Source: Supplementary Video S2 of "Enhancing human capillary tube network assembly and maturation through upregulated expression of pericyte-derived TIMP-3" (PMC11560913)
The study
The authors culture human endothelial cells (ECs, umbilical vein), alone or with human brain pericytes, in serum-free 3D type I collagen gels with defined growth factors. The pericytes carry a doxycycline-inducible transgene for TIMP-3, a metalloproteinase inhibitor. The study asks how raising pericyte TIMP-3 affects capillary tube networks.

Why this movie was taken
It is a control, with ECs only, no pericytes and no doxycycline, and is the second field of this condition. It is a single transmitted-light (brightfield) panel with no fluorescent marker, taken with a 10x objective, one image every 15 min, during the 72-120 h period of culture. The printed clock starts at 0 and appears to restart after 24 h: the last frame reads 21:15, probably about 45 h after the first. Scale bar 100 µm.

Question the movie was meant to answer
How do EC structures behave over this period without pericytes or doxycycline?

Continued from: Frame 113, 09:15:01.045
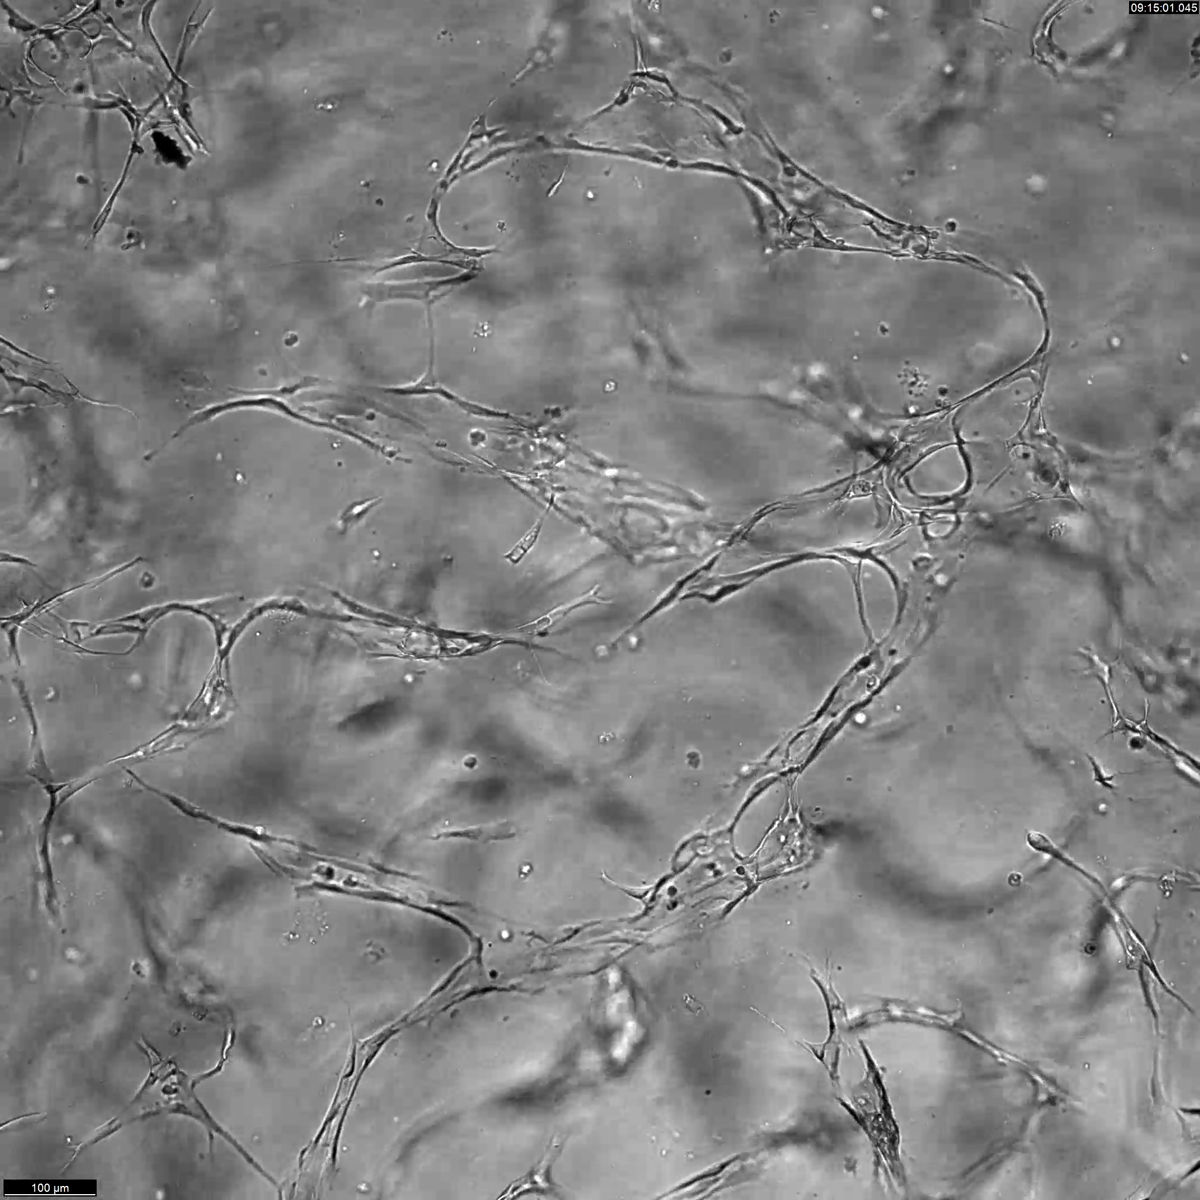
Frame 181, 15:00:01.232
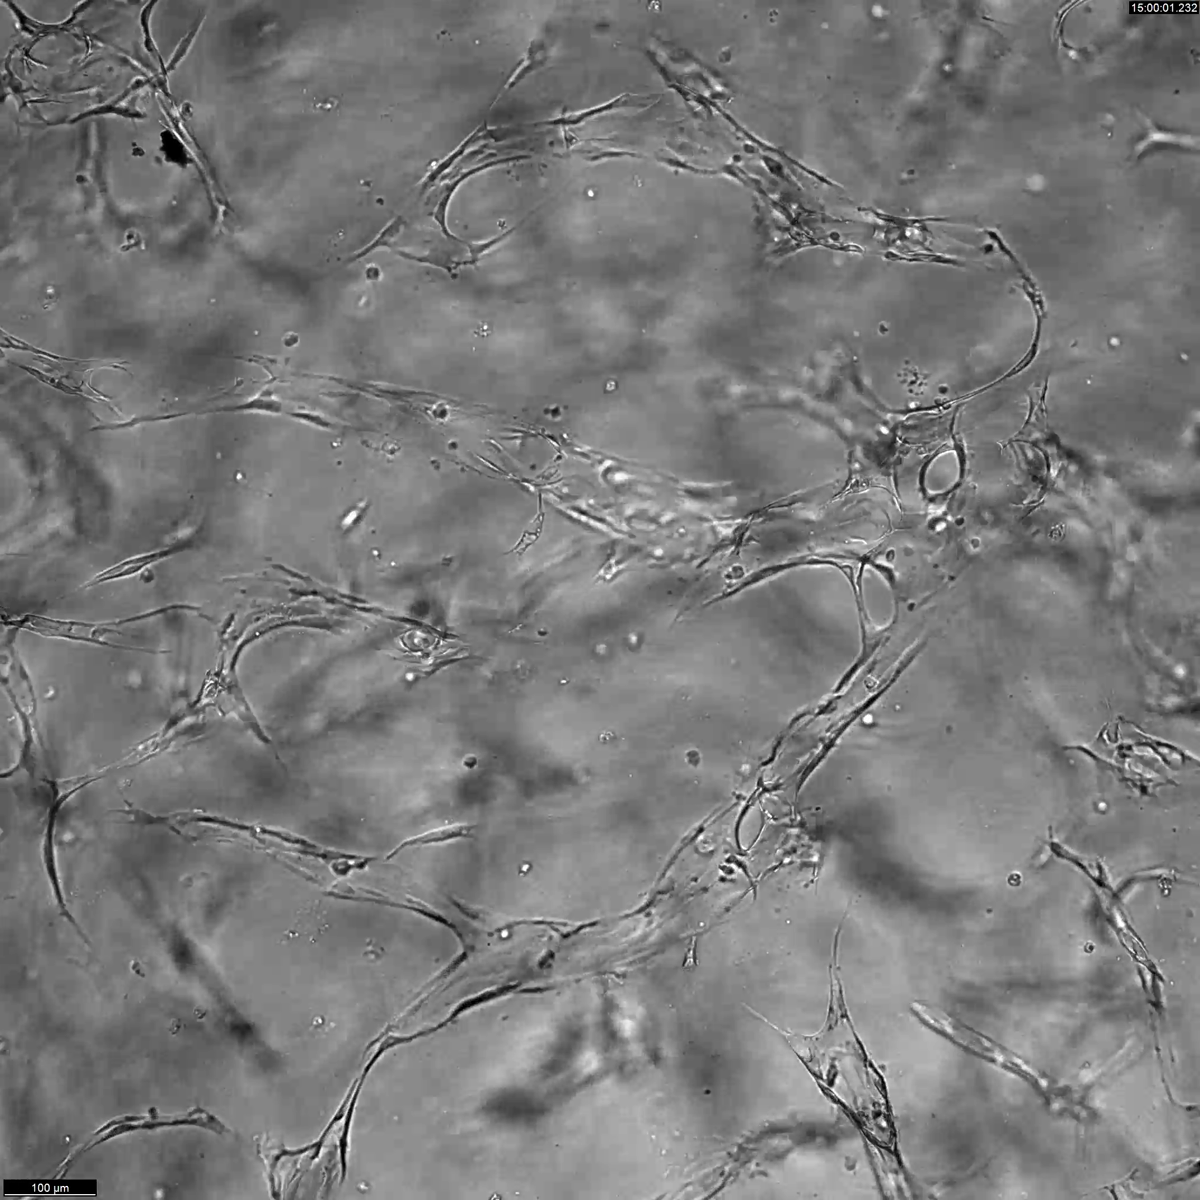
The endothelial cells are now trading connectivity for wider segments, with losses and gains occurring side by side. The lower elbow opens most: its outer walls separate from roughly 40 to 60-70 µm. This could be lumen growth with matrix clearance, though the streaks between the walls would also fit a flattened cell sheet. Nearby, the lone spindle cell creeps toward the tube and touches its wall by about 13:00, so it may be recruited into it.

Elsewhere, links fail. The lower-left segment's forked tip pulls out into a long process that thins from about 12:30 and survives as a thread until about 14:45. The segment then ends bluntly, and the middle tube's facing tip, which had advanced until 14:00, withdraws. The adjacent lower-left arch also opens, while its node sends out a sprout of roughly 80 µm. The right-hand arch snaps between 11:45 and 12:00, its ends drawing back, but a thread spans the gap by about 13:15-13:30, so a rupture can be rebridged in under two hours.

The diagonal tube's small loops tighten, probably as actomyosin tension draws their walls inward, though focus contributes.

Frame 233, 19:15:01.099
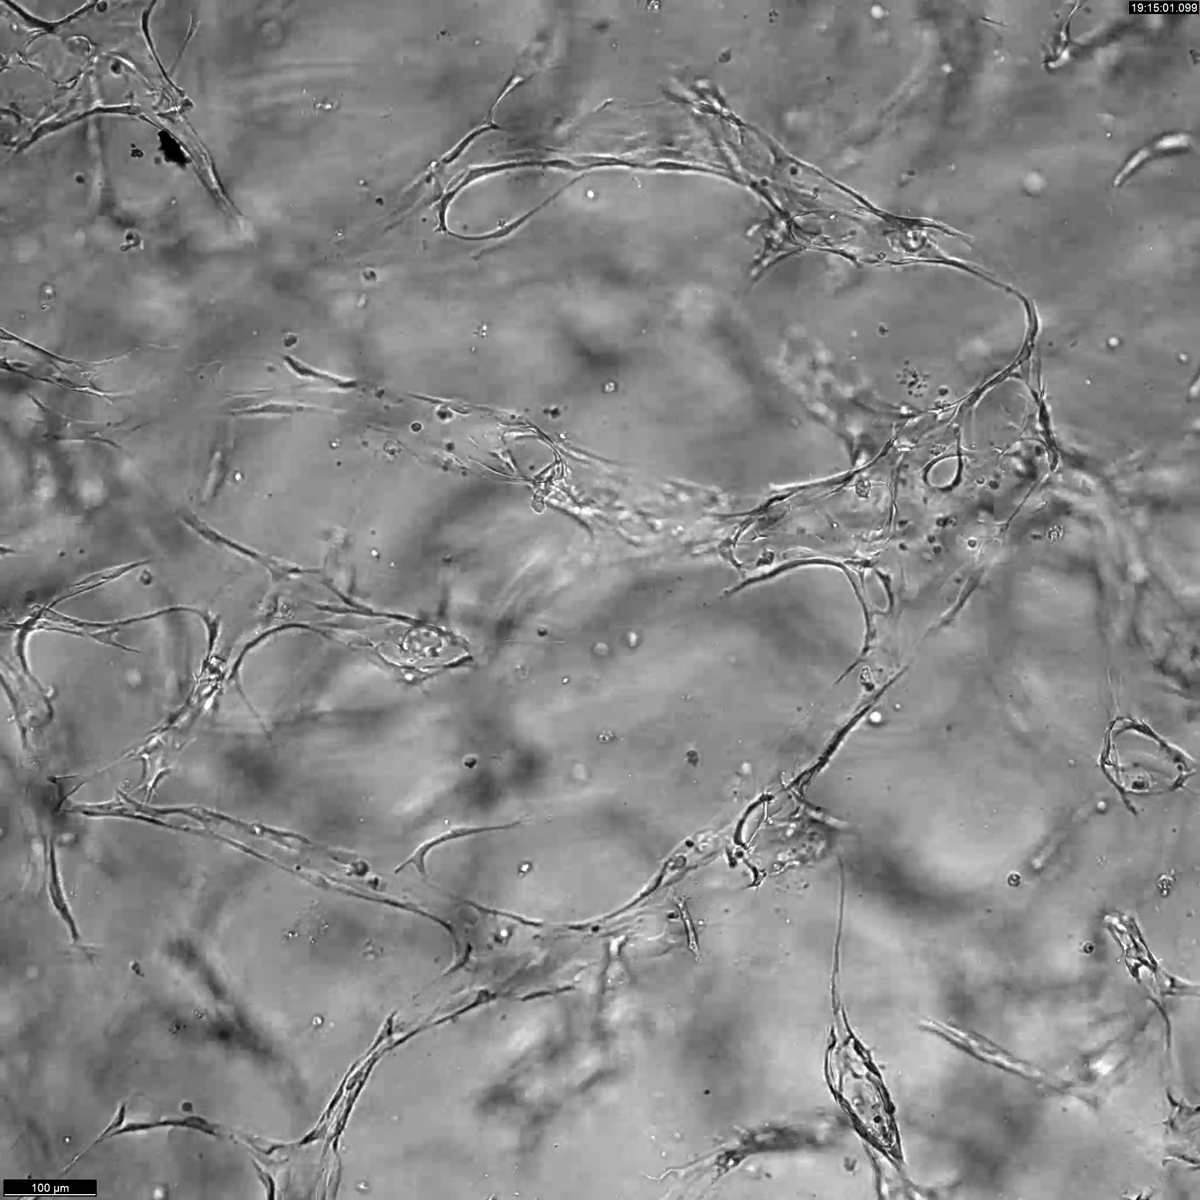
The endothelial network is consolidating around fewer, smoother strands, and its clearest wide segment narrows. The diagonal tube keeps two separated walls until about 17:00. Its left wall then parts from the lower strand, leaving mostly one thick line by 19:15. That suggests lumen collapse under actomyosin tension as a collagen anchor failed, although a wall shifting out of focus could exaggerate it.

Cells also gain links. The long strand above the lower elbow now meets the dark node at far left, and the lower-left arch joins its neighbour. The right-hand arch, interrupted again during the interval, ends as a continuous smooth curve. The upper arch's inner wall closes into a smooth loop.

The spindle cell lets go of the elbow by about 16:00, but a second process reaches the wall from about 17:00 to 18:45. By 19:15 the cell is elongated, forked and just clear of the wall, as if testing repeated contacts. The elbow's outer wall repeatedly rounds and rejoins, leaving a gap now. A strand near the right margin withdraws its tip by roughly 100 µm, while the lower-right tube drops a side spike and lengthens one process by about 50 µm, reaching the diagonal tube's base by about 18:15.

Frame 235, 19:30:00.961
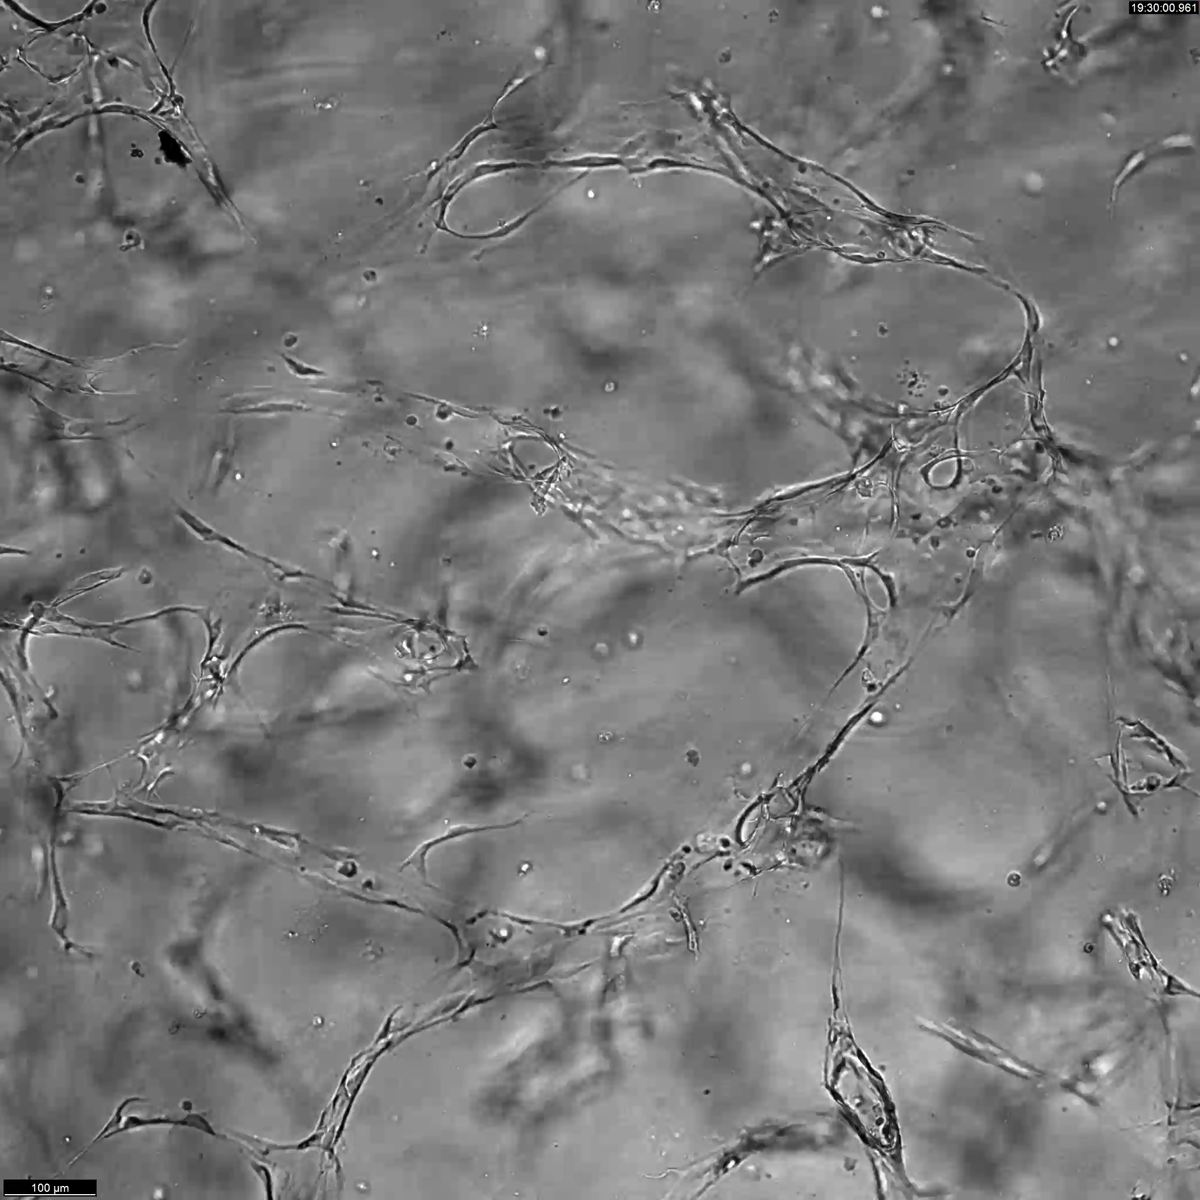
Over 15 minutes the endothelial cells keep the network's main paths but lose some local outlines, with smooth walls giving way to angular, spiky ones. The lower-left segment, called the middle tube from here on because it lies between the lower-left arch and the right-hand network, loses much of the lower wall of its lens-shaped tip and becomes a ragged star. At the right margin, the isolated ring-shaped structure goes from a rounded to a narrower, triangular outline. Speed like this suggests actomyosin pulling walls in between remaining collagen anchors, possibly with partial lumen collapse; it is too quick to need new proteolysis, although a wall tilting out of focus would look similar.

At the diagonal tube's base, the dark hooked wall below the small loop pulls back, leaving granules, while the adjacent cells bunch together. The upper right limb of that tube thins but still appears to reach the base. To the left, the long pointed strand loses its visible link to a short remnant.

Protrusion continues too: the lower-left downward process bends at its tip and extends sideways. The thread above the lower-right tube persists.

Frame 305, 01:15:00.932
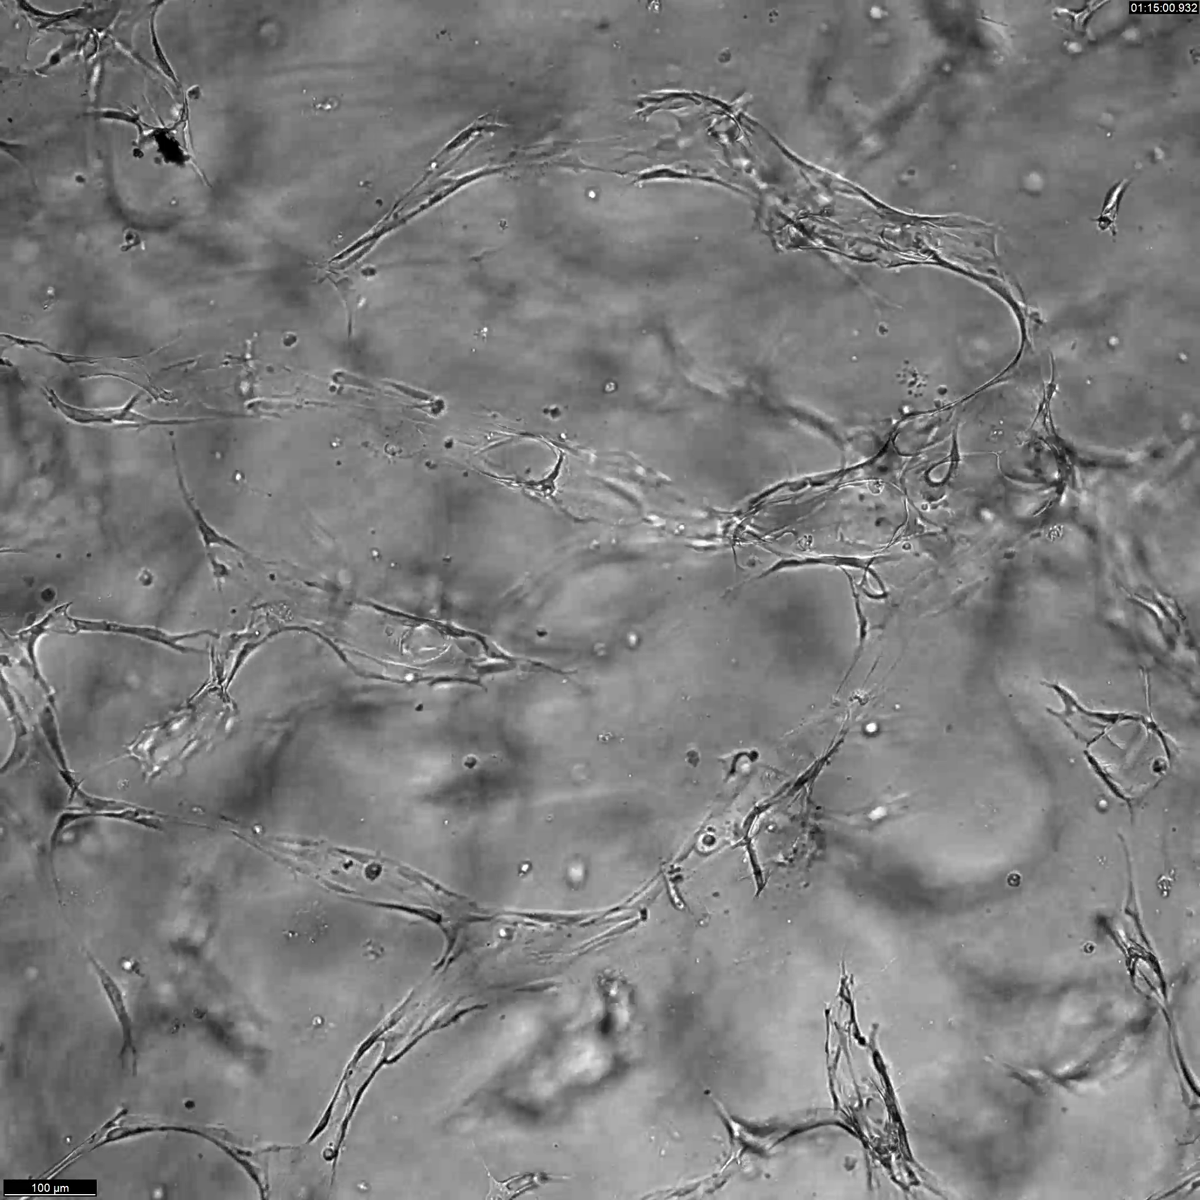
The endothelial cells are consolidating the lower-left network while the diagonal route loses continuity. The lone spindle cell meets the tube wall again by about 21:00-22:00, draws in its long process, shrinks to a bump by about 23:15, and is no longer distinct by about midnight, leaving a smooth outline. It was probably taken into the tube after repeated contacts, although overlap in depth is possible. At the elbow, the hooked wall bridges the gap to the downward tube by about 21:15, making a Y-shaped junction. From about 00:15 a gap separates hook and tube again, so the junction is not yet stable, although focus may contribute.

The middle tube rebuilds its lower wall, joins the lower-left arch and extends a fine process beyond its tip, so its earlier ragged narrowing was reversible. A widened lumen is plausible but unproven.

Elsewhere, the diagonal tube is reduced to faint threads near its middle, and the upper arch thins where its left limb pulls straight. The lower-right tube's long thread withdraws, leaving an open-looking, spiky end. Actomyosin tension probably breaks weak links while stable adhesions preserve others.

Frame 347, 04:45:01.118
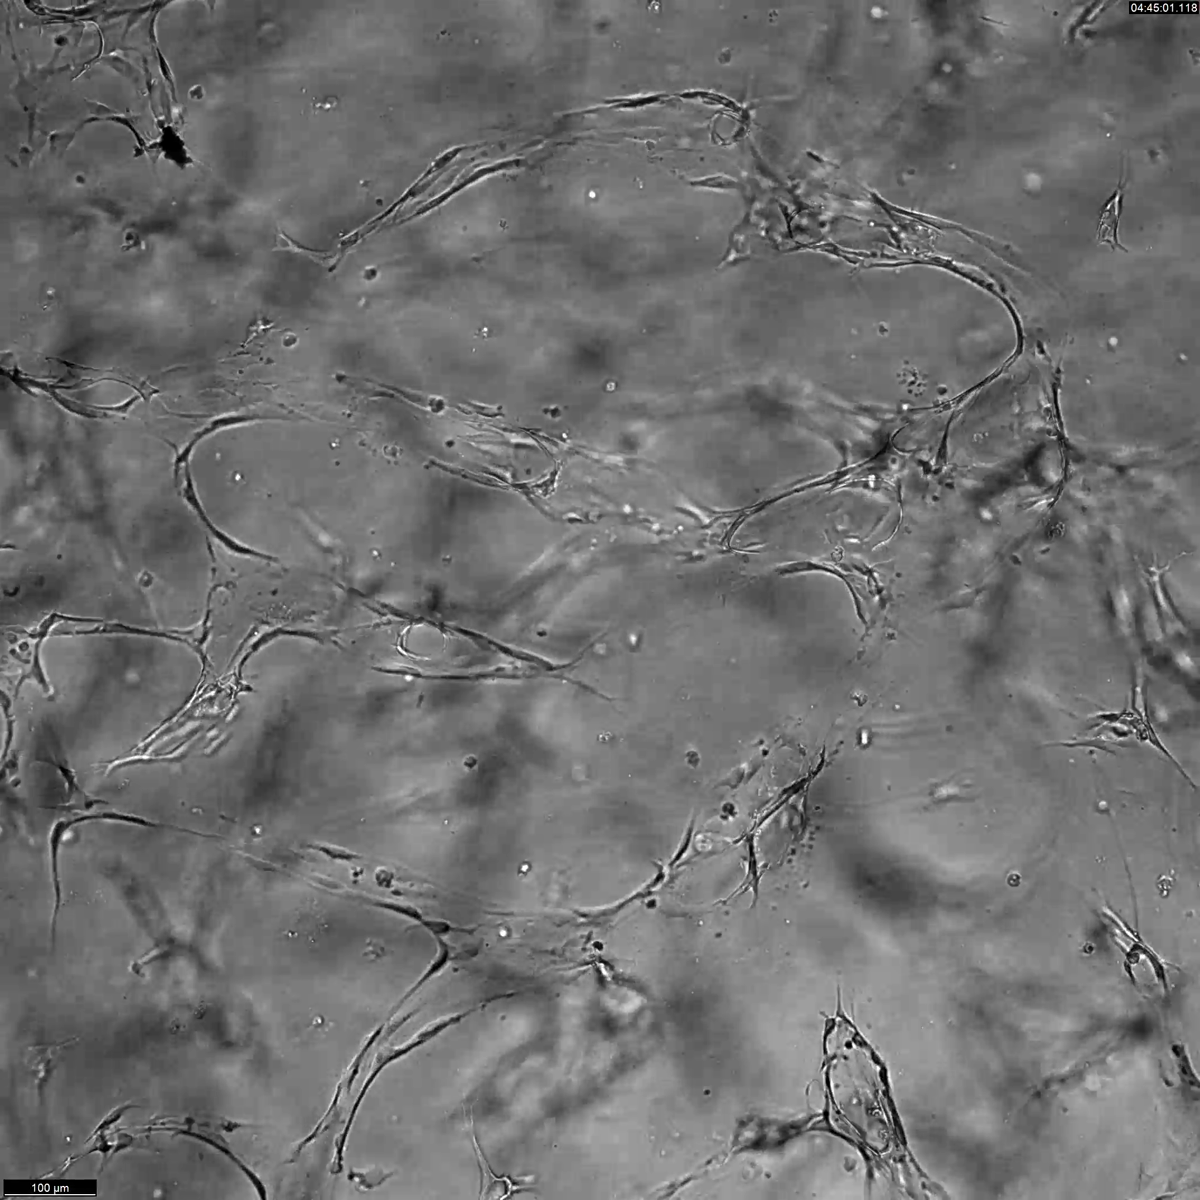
The endothelial cells keep reallocating tension, strengthening some strands while neighbouring enclosures fail. Between the upper-left strand and the lower-left network, a thin, angular process thickens into a smooth, continuous arc, re-forming the left arch, with a fine link now reaching the left node beneath it. The hook also rejoins the downward tube, restoring the Y-shaped junction by 04:45. Nearby, the far-left arch's vertical strand parts between about 01:45 and 02:30. Its ends recoil to leave a gap of roughly 70 µm, while the ragged sheet at the adjacent node stretches into a point.

The upper arch's roof joins its left limb but loses its outer wall to the right-hand cluster. The right-margin ring folds into a compact, spiky star by about 03:00, most simply explained by contraction after anchors failed. The diagonal tube's last threads fade, completing that break, while cells at its base form a smooth curve.

The lower-right tube's spiky end rounds into a cap, mostly within the final half hour, suggesting the walls resealed around a clear interior, perhaps a lumen. The middle tube's link to the lower-left arch comes and goes, so the joining I described is not stable.

